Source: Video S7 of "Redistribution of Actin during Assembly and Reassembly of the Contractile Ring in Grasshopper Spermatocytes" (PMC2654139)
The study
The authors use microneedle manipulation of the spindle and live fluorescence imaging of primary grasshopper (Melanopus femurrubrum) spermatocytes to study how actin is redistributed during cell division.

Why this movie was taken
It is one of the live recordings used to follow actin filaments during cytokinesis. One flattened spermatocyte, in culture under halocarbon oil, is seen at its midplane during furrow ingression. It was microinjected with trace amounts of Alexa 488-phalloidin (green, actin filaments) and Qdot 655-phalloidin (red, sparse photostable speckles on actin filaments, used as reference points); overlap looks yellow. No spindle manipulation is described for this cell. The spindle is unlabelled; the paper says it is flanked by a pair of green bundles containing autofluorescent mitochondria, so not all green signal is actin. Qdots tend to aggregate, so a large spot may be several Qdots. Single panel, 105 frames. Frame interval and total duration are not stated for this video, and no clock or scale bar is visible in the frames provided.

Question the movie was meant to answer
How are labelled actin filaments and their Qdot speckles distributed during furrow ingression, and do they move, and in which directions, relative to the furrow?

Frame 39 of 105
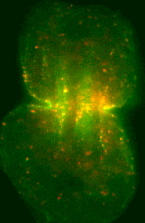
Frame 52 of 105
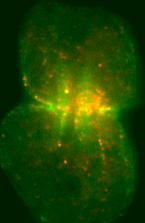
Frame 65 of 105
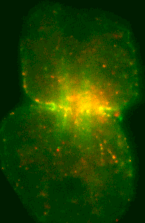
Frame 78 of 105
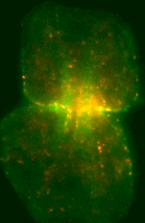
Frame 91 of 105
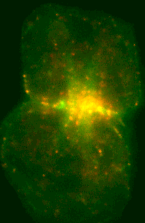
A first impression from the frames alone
The tip that keeps advancing is rich in Alexa-phalloidin but poor in Qdots, while the stalled tip carries both. Seen: from about frame 36 the tip opposite the cloud is a loop, later a compact spot, with strong Alexa-phalloidin and few Qdots, although Qdot speckles line the cleft behind it and the cytoplasm ahead. The cloud-side tip carries both labels. The difference persists across the frame 84-85 jump. Known: both probes bind actin filaments, but a Qdot conjugate is far larger than a small dye conjugate. Inference: if flowing cortical filaments simply filled this tip, their Qdots should collect there too. The advancing tip may instead be built largely from locally assembled filaments labelled by freely diffusing Alexa-phalloidin, or its network may be too dense for Qdots, or Qdot-bearing filaments may be left behind in the cleft as the tip moves on. This bears on flow versus local assembly, which the notes left untested.

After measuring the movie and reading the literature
One furrow tip is dye-rich, Qdot-poor
In one dividing grasshopper cell, one tip of the cleavage furrow shines with a small actin dye but carries few of the larger quantum-dot actin markers; the opposite tip is overexposed, the one other cell that could be checked does not clearly show it, and the cause is untested.

The tests that would separate local assembly, size exclusion and sparse labelling (photobleaching, a non-binding Qdot, several cells) cannot be run on these movies. The two-tip comparison mostly fails: right-tip red is clipped in 43% of pixels at frames 36-52 and 92% by the end, leaving 7 usable frames of 105, all early, with ratios 1.28 right and 1.02 left. Repetition came out 0 of 1 testable movie.

What is seen concerns one tip of one cell. The left tip, away from the Qdot cloud, becomes a bright Alexa-phalloidin loop and then a spot without a matching Qdot peak. From frame 19 its background-subtracted Qdot/Alexa ratio is 0.45-0.59, against 1.1-1.6 in the cleft walls behind and 1.3-1.8 ahead. Red is essentially unsaturated there and the channels align within 0.4 pixel. Raw values show a smaller difference, reversed in frames 1-18. The pattern begins before frame 36.

Qdot poverty does not mark advance throughout. Until about frame 52 the Qdot-rich right tip moved faster; afterwards it stalled while the left continued, as the first reader said.

How unusual is the tip? In one measure 15-23% of other cortical patches are as Qdot-poor. A second gives 17-26% until frame 84 but 9% in frames 85-105, which counts against the tip being ordinary late on. The controls are mostly dimmer than the tip, and no proper brightness-matched set exists. In S6 the left tip was above its walls in 8 of 14 frames and below in 6, including 29-32, so S6 fails to repeat the claim rather than refuting it. S8 shows speckles in and entering a tip.

I favour sparse labelling of one dense patch with Qdot-bearing cortical actin lagging behind, at about even odds. The paper describes trace, stochastic, aggregating Qdots, and 3 of 3 usable trailing Qdot follows moved slower than the tip. That the lag explains the ratio is inference. Local assembly and size exclusion stay open; exclusion is known for myosin in dense cortex, local assembly in other furrows, and flow differences between ring edges in C. elegans.

Figure 5B shows the asymmetry without comment. The text already weighs de novo assembly against transport, and reports intact filaments entering the ring. What is left as new is one tip's lower ratio. Unclipped two-channel data from several cells would settle whether it is reproducible.

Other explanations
(a) Local assembly labelled by free Alexa-phalloidin, about 15%. For: strong Alexa, few Qdots. Against: S6 does not clearly show it; the Qdot-rich tip ingressed faster until about frame 52; the authors track intact Qdot filaments entering the ring. Photobleaching or labelled G-actin is needed and cannot be run here.
(b) Size exclusion from a dense ring, about 15%. For: large myosin filaments are kept out of dense cortex (PMC8586027). Against: Qdot signal at the S6 left tip and speckles at the S8 tip. A non-binding Qdot control is needed and absent.
(c) Qdot filaments moved round the ring to the cloud side, about 6%. For: circumferential flow at lagging edges in C. elegans. Against: the side difference precedes the stall. Not visible in a midplane movie.
(d) Display artefact causing the left dip, about 10%. For: the dip is smaller in raw values and reversed at frames 1-18; clipped zeros and unknown contrast. Against: unsaturated, aligned, same sign in all later blocks. Saturation does make the two-tip contrast unusable.
(e) Autofluorescence or other, about 4%. The green loop follows the cleft, apart from the mitochondrial bundle, in frames 1-34.

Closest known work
Nearest: PMC2654139 (opened), the source: same cell, both probes merge into the ring, de novo assembly and transport discussed; left as new is only the lower Qdot/Alexa ratio at one tip. 
PMC8586027 (opened, passages): steric exclusion of myosin filaments from dense cortex; different probe, cell and place. 
PMC5691081 (opened, passages): local formin-driven beta-actin assembly at the furrow; no Qdots or tip asymmetry. 
PMC12013513 (opened, passages): leading/lagging ring edges in C. elegans, ring-directed flow higher at the leading edge. 
PMC10709429 (opened, passages): circumferential flow at the lagging edge; myosin foci, no probe ratios. 
Searches returned no report of this probe mismatch; they cover open titles and abstracts only.

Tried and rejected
Right-tip ratio after frame 9: red saturation. Channel misregistration: 0.4 px or less. First S6 script failed, rewritten; S6 right tip and left picks after frame 31 unreliable. S8 template match: scores near 0.85 at unrelated frames, no information. One trailing Qdot follow jumped and was discarded. Intensity-matched control patches: too few, none after frame 65. Not run: turnover, non-binding Qdot and more cells, which the movies cannot supply; the tool allowance is used up.

